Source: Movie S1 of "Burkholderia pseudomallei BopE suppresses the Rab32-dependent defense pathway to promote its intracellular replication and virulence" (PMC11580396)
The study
The authors infect mouse macrophage-like RAW264.7 cells with the bacterium B. pseudomallei, which causes melioidosis, and study how Rab32, a small host GTPase involved in vesicle traffic, relates to the bacteria inside the cells. They change Rab32 levels and also examine bacterial secreted proteins.

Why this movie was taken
It is the live-cell companion to fixed-cell images of Rab32 and bacteria in infected RAW264.7 cells (10 bacteria per cell; fixed at 2 h after infection). It is a single panel of fluorescence with green, red-orange and blue signals. The available text does not give the movie's colour key. In the matching fixed images Rab32 is green and B. pseudomallei is red, and DAPI marks nuclei; the same scheme is likely here but not confirmed. The cell type, the way Rab32 and bacteria were labelled for live imaging, the frame interval, the time after infection and the scale are not stated for the movie.

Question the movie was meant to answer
Where are the Rab32 signal and the bacteria relative to each other inside a living infected cell, and does this change over time?

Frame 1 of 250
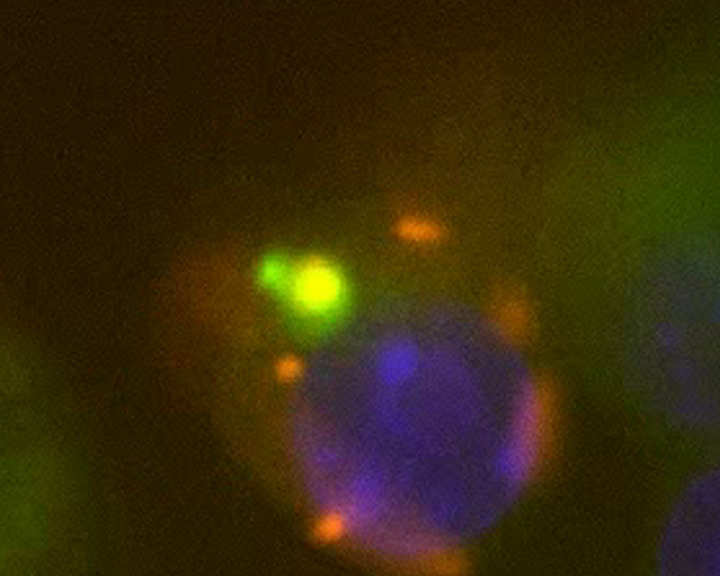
The system is probably a macrophage-like cell that has taken up *B. pseudomallei*. A macrophage normally encloses a bacterium in a phagosome, which matures by fusing with endosomes and lysosomes. Rab32, a GTPase that binds membranes in its GTP-bound form, directs traffic to lysosome-related organelles and, with BLOC-3, restricts *Salmonella* Typhi in mouse macrophages (PMC7772198). In earlier fixed-cell work on RAW264.7 cells it also coated *B. pseudomallei* phagosomes, most often at 2 h (about 60%), and promoted their fusion with lysosomes (PMC6594657). *B. pseudomallei* can escape into the cytosol using a type III secretion system, so the movie asks whether Rab32 meets the bacteria before that, and whether contact lasts.

Assuming the labels match the fixed images, Rab32 is already concentrated beside the nucleus in one large body and a smaller one touching it. The large body also carries strong bacterial signal inside a Rab32-rich rim, as expected if Rab32 coats a vacuole holding one or more bacteria; the small body has far less of it for its Rab32, so bleed-through alone does not explain the core. The small body may be a vesicle docking or budding. Several other bacterium-like bodies, one of them elongated, lie around the nucleus without obvious Rab32, so association appears selective. The nucleus is intact, with bright DNA foci resembling mouse chromocentres. One frame cannot show whether Rab32 is arriving, staying or leaving.

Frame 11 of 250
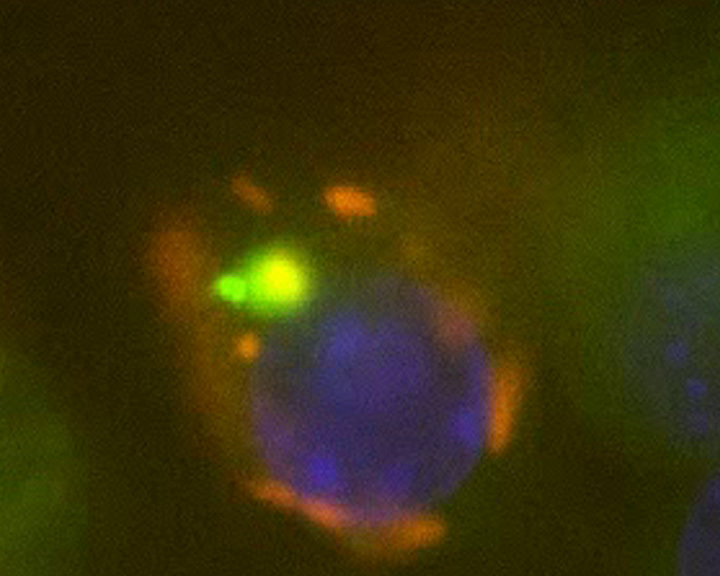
Rab32 stays on the same compartment while the macrophage's contents shift, which favours a stable association over a brief encounter. The nucleus, the Rab32-positive pair and most nearby bacteria move together, away from the neighbouring cell whose nucleus lies closest, while other nuclei do not follow, so the host cell probably crept or rearranged its cytoplasm.

Within the pair, the small Rab32 body swings around the large one without separating, as a tethered vesicle or connected tubule would; fusion is not visible. The bacterial signal now sits toward the side of the large body away from the small one, with Rab32 filling the space between, so the compartment may be lopsided or have turned.

The other bacteria still lack obvious Rab32. Several now appear as rods pressed along the nuclear edge, and another appears above the Rab32 body, but sharper focus there could explain both without growth or swimming. Their lack of Rab32 fits cytosolic escape or a different type of vacuole; this movie cannot tell which.

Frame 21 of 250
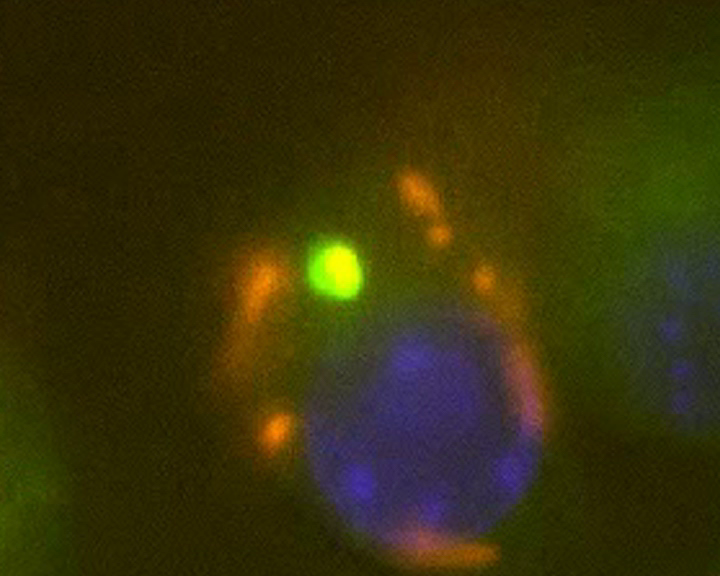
The Rab32-coated compartment keeps its bacterial cargo and has become compact. The small Rab32 body first swung toward the nucleus, still touching, and then stopped being distinct. A Rab32-rich crescent now abuts the bacterial signal inside one body. This could be fusion, but the small body may simply lie above or below the large one or have left focus. The compartment's sharper outline reflects a focus change, so its apparent shrinkage is not evidence of compaction or degradation.

The nucleus and compartment reverse direction and now shift toward the neighbouring cell, whose nucleus barely moves, so the host cell shifts back and forth rather than creeping steadily. The gap between compartment and nucleus also widens, so the compartment is being carried partly independently, perhaps along the cytoskeleton.

The bacteria above it rotate and rearrange relative to each other yet still lack obvious Rab32. That mobility would suit cytosolic bacteria; elsewhere *B. pseudomallei* uses BimA-driven actin, but actin is not labelled here, and moving vacuoles could look similar.

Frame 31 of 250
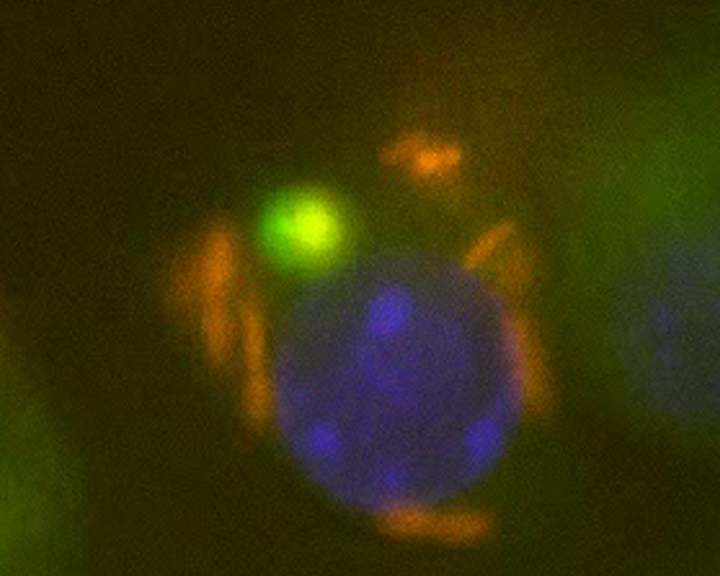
Rab32 stays with its bacterial cargo as the macrophage moves its contents back, so their association survives another repositioning. The nucleus and compartment travel together by almost the same amount, now away from the neighbouring cell whose nucleus they had approached. This second reversal fits a cell shifting back and forth, perhaps with some drift, since the neighbour's nucleus also moves slightly the same way.

The compartment keeps nearly the same distance from the nuclear centre, and its Rab32-rich side still lies beside the bacterial signal. That stable asymmetry suits two joined bodies or an off-centre bacterium in one vacuole. Its larger, softer outline is mainly defocus, not evidence of swelling.

The bacteria without obvious Rab32 are more mobile. Two spots beside the nucleus give way to elongated rods, probably tilting into the focal plane rather than growing, and the pair above it reorients. A slim, sharply focused rod lies on the nuclear edge with essentially no Rab32. No bacterium visibly acquires Rab32, even near the coated compartment, so proximity alone seems insufficient for recruitment.

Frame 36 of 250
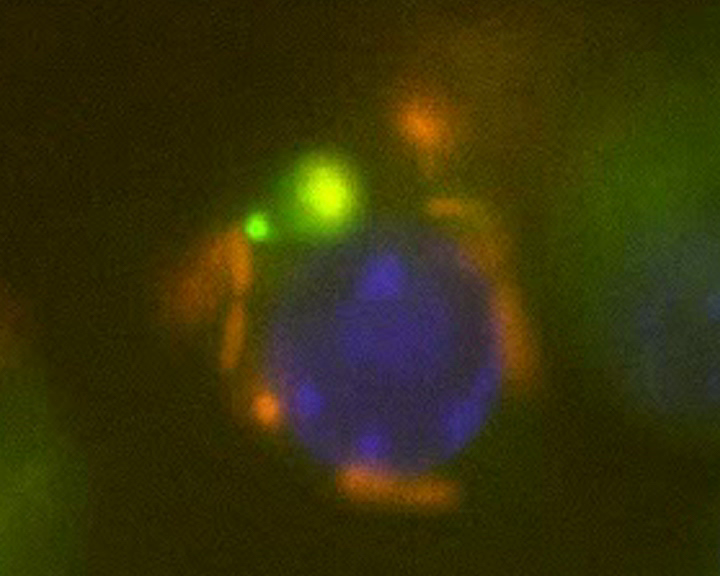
A small Rab32-rich body is now separate from the bacterium-containing compartment, so Rab32 membranes here appear to be a changing set of vesicles rather than one fixed coat. It lies at the tip of a rod lacking obvious Rab32 along its length. It could be the earlier small body moving away, a vesicle that budded off, or one arriving from another depth. It is sharp while the large compartment is blurred, so they probably sit at different heights, and the tip contact may be only overlap. If it is the earlier body, the fusion I suggested did not happen, but a dim Rab32 crescent still flanks the large compartment, so it may be a third structure.

The large compartment keeps its bacterial signal while sliding along the nuclear edge, although the chromocentres barely rotate, which supports cytoplasmic transport. Beside the nucleus, two bacterial segments now lie end to end; division is possible, but overlapping or refocused rods are equally plausible.

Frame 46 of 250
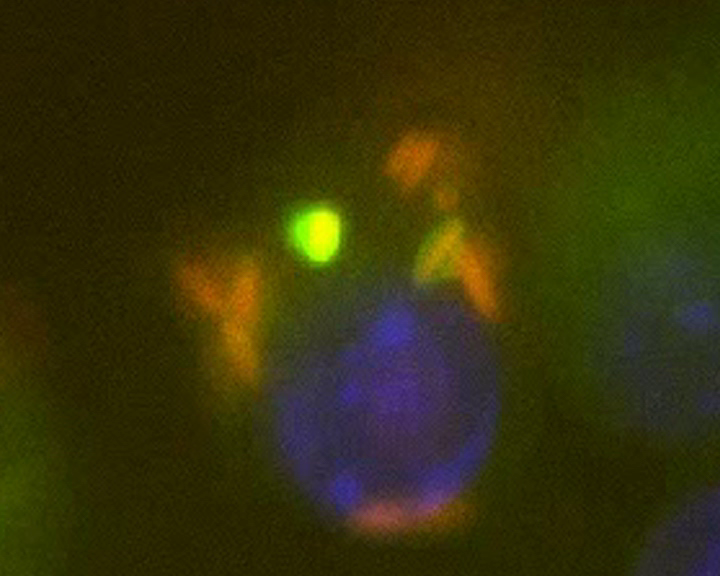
Rab32 now gathers around a second bacterium. The slim rod at the nuclear edge, which earlier showed almost none, first sits inside a thin Rab32 outline with a visible gap along both flanks, then in a brighter oval. Rab32 signal on the rod rises about threefold over this interval, while an equally bright bacterium touching its tip gains none, so bleed-through does not explain it. This looks like recruitment to a roomy vacuole around a single bacterium, as the cell would need before steering it toward lysosomes. A Rab32-bearing vacuole settling over the rod from another depth could look similar, and following the rod between widely spaced views is an inference.

The original compartment keeps its bacterial cargo as the macrophage shifts its contents again. Nucleus and compartment move together, away from the upper bacteria's original position, while the adjacent nucleus stays nearly still. Back in focus, the compartment shows a Rab32-rich side against a bacterial side, so this lopsided arrangement is lasting. The small Rab32 body is no longer distinct; it may have rejoined the compartment or left focus. The bacterium at the opposite nuclear edge now overlaps the nucleus, probably above or below it rather than inside.

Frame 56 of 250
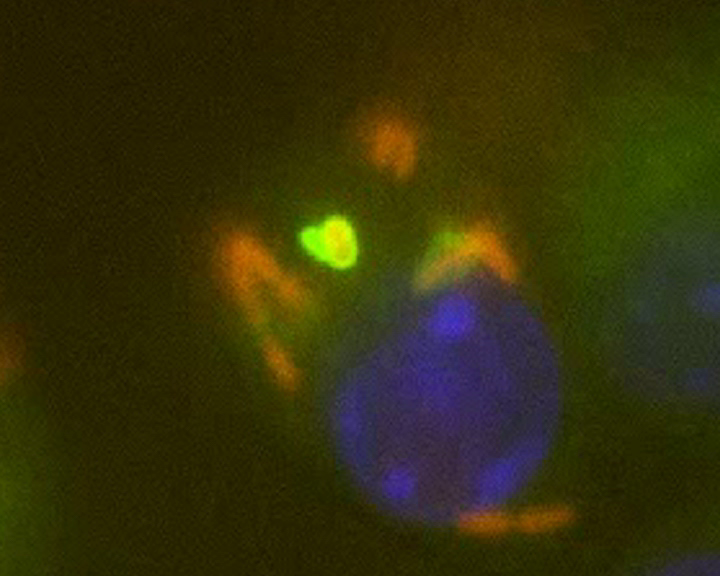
The second bacterium holds and slightly strengthens its Rab32 coat. The coated rod now lies flatter against the nucleus and meets an uncoated bacterium end to end in a bent V; Rab32 stops where the uncoated one begins. Rab32 outlines the coated rod and is brightest in a patch on its outer flank, which could be an uneven coat or a Rab32 vesicle joining it. The boundary between two touching bacteria makes selective recruitment more likely than signal spreading with proximity.

The original compartment keeps its bacterial cargo but no longer travels in step with the nucleus. The nucleus slides toward the neighbouring cell with its chromocentre pattern unrotated, while the compartment shifts only about a quarter as far that way. It is therefore not fixed to the nucleus, and may be held by the cytoskeleton or another part of the cytoplasm.

Now sharper, the compartment shows a thin Rab32 rim around a bacterial core, with a Rab32-only lobe on one side. This favours two joined bodies, a coated vacuole and an attached vesicle; the lobe may be the small body rejoined, but fusion is not visible. At the opposite nuclear edge, two rods lie end to end, partly beyond the nucleus, supporting a position outside it; division was not seen.

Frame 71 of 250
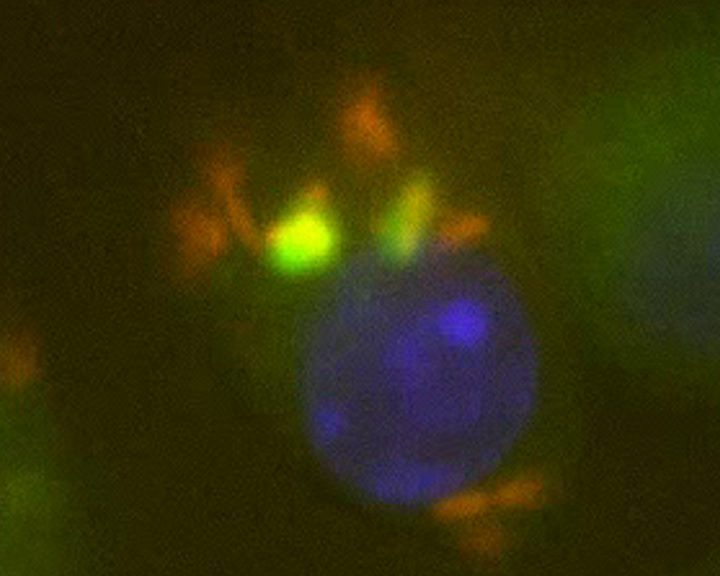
Rab32 keeps building up on the second bacterium. Its signal on the rod nearly doubles over this interval, through changes of focus and tilt, and when sharp it forms a thin sleeve along the whole length. A Rab32-only body beside the rod midway may be a vesicle delivering membrane, but joining was not seen. The bacterium touching the rod stays Rab32-poor at similar bacterial brightness, which argues against bleed-through and for a difference in the membrane, or lack of membrane, around each. Continued growth of the coat fits gradual recruitment better than a vacuole that was fully coated from the start.

The original compartment keeps its bacterial cargo, and its Rab32-rich lobe swings toward the nuclear side without a visible fusion. Uncoated bacteria now overlap or touch its edge.

The nucleus rotates, its chromocentres turning together by roughly a third of a right angle, yet the compartment and the end-to-end bacteria do not turn with it. They are therefore probably not fixed to the nuclear envelope. In other cells, microtubule motors can turn the nucleus this way.

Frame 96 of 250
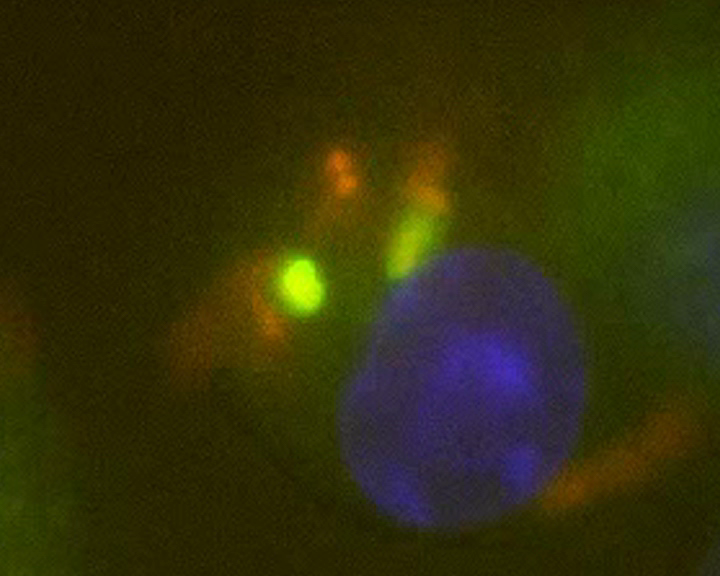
The second bacterium keeps its Rab32 coat while its neighbour's contact proves temporary, which strengthens the case for a lasting, selective association. Rab32 outlines this rod throughout, with the end nearest the nucleus richer midway, perhaps a Rab32 vesicle touching its pole or an uneven coat. The Rab32-poor neighbour swings parallel to it, then moves to its far tip without visibly gaining Rab32. The two therefore probably occupy separate environments, although neither a vacuole nor cytosolic release is directly shown.

The original compartment also keeps its cargo. Its Rab32 lobe, first turned away from the nucleus, later becomes indistinct, so rotation, defocus or fusion all remain possible. The small uncoated bacterium at its edge separates, so that contact was transient or only overlap.

Other uncoated bacteria rearrange more freely than the coated rod, suggesting looser confinement. The nucleus shows a shallow indentation facing the compartment, but a change in nuclear orientation or focus could have revealed it.

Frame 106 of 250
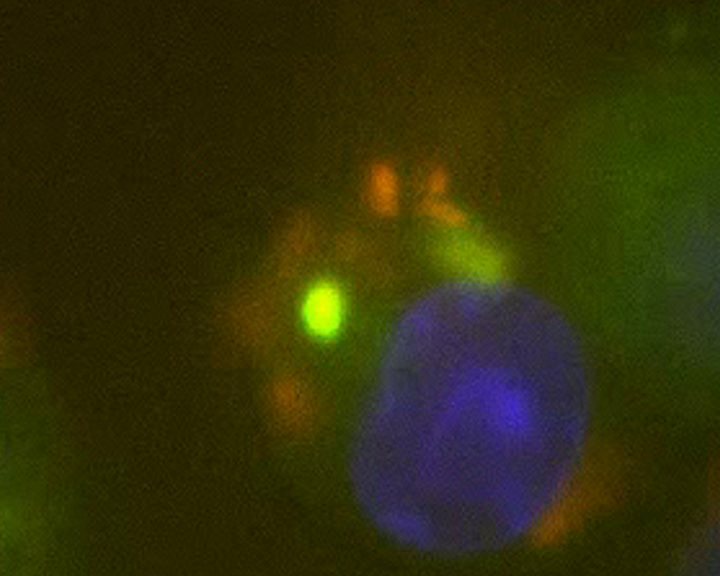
The second Rab32-coated bacterium proves more mobile than I suggested: it swings through roughly a right angle and shifts along the top of the nucleus, from steeply upright to lying obliquely over it. Its Rab32 signal goes with it, as expected for membrane attached to the bacterium or its vacuole. The bacterial core is now hard to make out, but the rod is defocused, so this does not show killing or loss. Two Rab32-poor segments sit near its far end, one touching, and still show no clear Rab32.

The original compartment keeps a centred bacterial signal inside a Rab32 rim and has no distinct lobe. The lobe may have merged or turned above or below the core; fusion was not seen. The compartment shifts in broadly the same direction as the nucleus, consistent with host-cell movement, while uncoated bacteria beside it rearrange. The shallow nuclear indentation persists across a gap from the compartment, so direct pressing is unlikely.

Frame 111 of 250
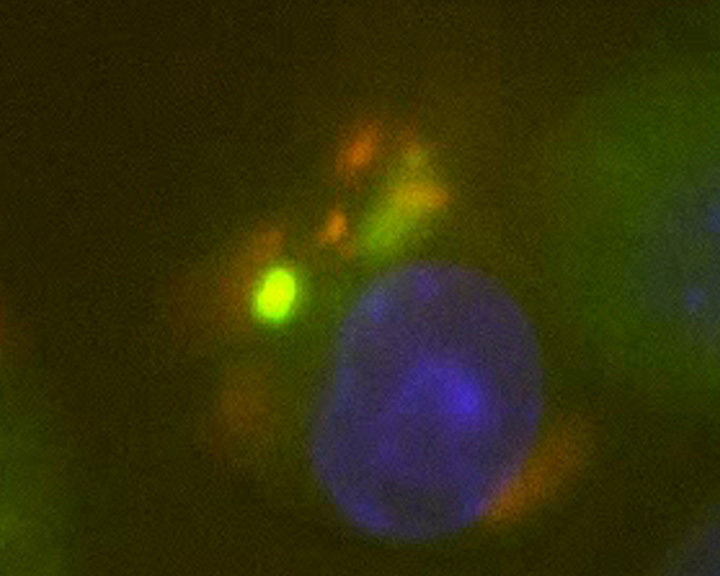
The macrophage shifts its contents as a unit again, and both Rab32-positive bodies go with it. The nucleus, the original compartment and the bacteria at the opposite nuclear edge move by similar amounts away from the neighbouring nucleus, which stays nearly in place. The chromocentre pattern barely turns, so this is mostly translation, probably host-cell creeping or cytoplasmic flow, though stage drift is less likely given the still neighbour.

The second Rab32-coated bacterium adds its own movement: it swings by roughly a right angle and pulls slightly clear of the nucleus, so it was resting near the envelope rather than anchored there. A bacterial segment now overlaps its middle. This is probably the Rab32-poor neighbour crossing above or below, since Rab32 signal extends past it on both sides, but the coated rod's own core could contribute. Overlap in this blurred region is not evidence of new recruitment.

The original compartment keeps its cargo and shows no separate lobe, while uncoated bacteria between the two bodies rearrange without gaining clear Rab32.

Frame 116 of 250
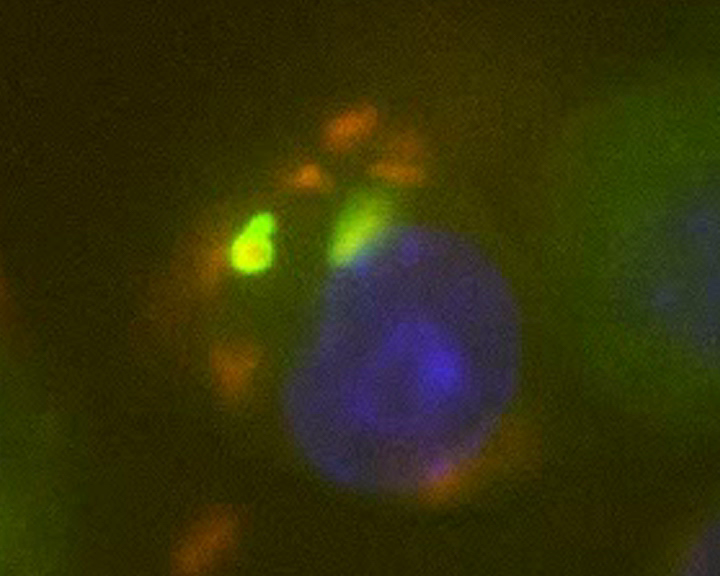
The Rab32 lobe is visible again on the original compartment, so its disappearance was not complete fusion. Now in focus, the lobe joins a round body with a bacterial core inside a Rab32 rim, which supports an attached vesicle or tubule that had turned out of view. A new lobe budding is less likely but possible.

The second Rab32-positive rod comes back to rest against the nucleus. The bacterial segment that overlapped its middle now lies beyond its far end, apparently without Rab32, supporting a neighbour crossing it. The rod itself now shows strong Rab32 but little distinct bacterial signal; defocus and the dominant Rab32 signal may hide its core, so this is not evidence of killing.

The nucleus, compartment and nearby bacteria again shift together, probably through host-cell movement, and a Rab32-poor bacterium below them probably enters view this way. At the opposite nuclear edge, a bacterium now overlaps the nuclear margin, either repositioned or at a different depth.

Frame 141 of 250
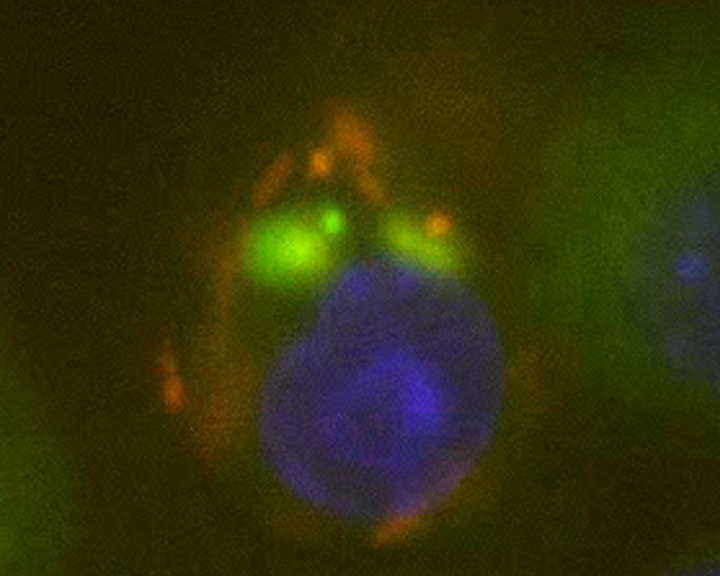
Both Rab32-coated bodies circulate the same way around the nucleus while its chromocentre pattern hardly turns, so cytoplasm or cytoskeletal transport, rather than nuclear rotation, probably carries them. The original compartment closes on the nucleus and meets the near end of the coated rod. The rod then slides and pivots over the nuclear surface, and a gap reopens. No fusion or exchange of Rab32 is visible, so they remain separate compartments, and the contact may have been only overlap.

As the rod comes into focus midway, bacterial signal reappears within its Rab32 outline, about as strong as when the rod was last sharp, confirming that its core was hidden earlier rather than lost. A Rab32-poor bacterium stays at its far end without gaining clear Rab32, again suggesting selective association.

The original compartment shows its bacterial side toward the nucleus, with Rab32 on the opposite side. A small, sharp Rab32 body then appears at its margin on the side facing the coated rod: the lobe swinging around, or another vesicle at a different depth. Budding was not seen.

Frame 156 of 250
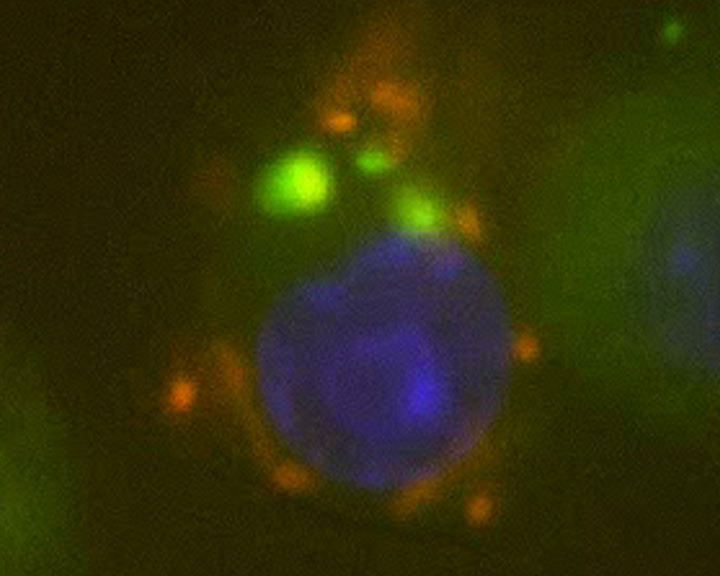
A small Rab32 vesicle pulls clear of the original bacterial compartment, so Rab32 here also sits on mobile membranes separate from the coated bacteria. The vesicle overlapped the compartment's edge, then appeared elongated beside it, and now lies across a clear gap, between the two coated bodies. The compartment still has its Rab32-rich lobe away from the nucleus and a bacterial core on the nuclear side, so the vesicle is probably a third structure rather than that lobe swung around, as I suggested. It may have budded off or only been passing at another depth. It shows no obvious bacterial core and has not visibly fused with either body.

The compartment moves the same way as the nucleus but farther, reopening the gap between them, which suggests added cytoplasmic transport. The coated rod looks shorter and rounder, probably because it tilted end-on, and its neighbour still lacks clear Rab32. Several other Rab32-poor bacteria sharpen around the nucleus; with focus changing, this is not evidence of replication.

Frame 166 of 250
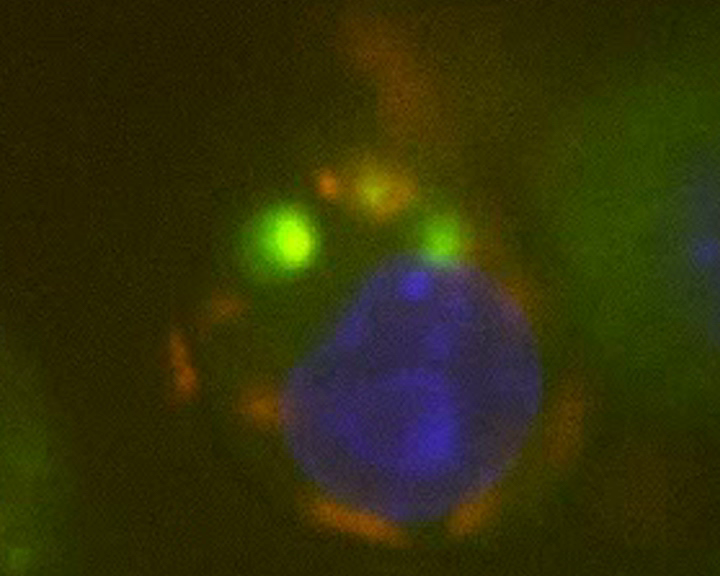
A third Rab32 association may be forming, as faint Rab32 signal now overlaps one of the previously Rab32-poor bacteria above the nucleus. The free vesicle stops being distinct midway, when a bacterium comes to lie between the two coated bodies with faint Rab32 along the flank facing the original compartment. Mixed signal then sits over that bacterium's blurred body, while the small bacterium beside it stays clear of Rab32. The vesicle may have docked and spread onto it, but lying above or below it would look the same, and fusion is not visible.

The second coated body loses its bacterial signal while keeping its Rab32: some remains midway, and by the end it looks like a Rab32-only vesicle. The bacterium may have left its vacuole, broken down or moved out of focus, or a vesicle may have replaced it in view.

The original compartment briefly sharpens to a bacterial core with an attached Rab32 lobe away from the nucleus, supporting my view that lobe and free vesicle are distinct. Its core is dimmer than in earlier sharp views.

At first the compartment shifts while the nucleus holds still; then they move together, the compartment farthest, suggesting local transport followed by host-cell movement. The nuclear side facing the compartment flattens across a gap, so direct pressing remains unlikely.

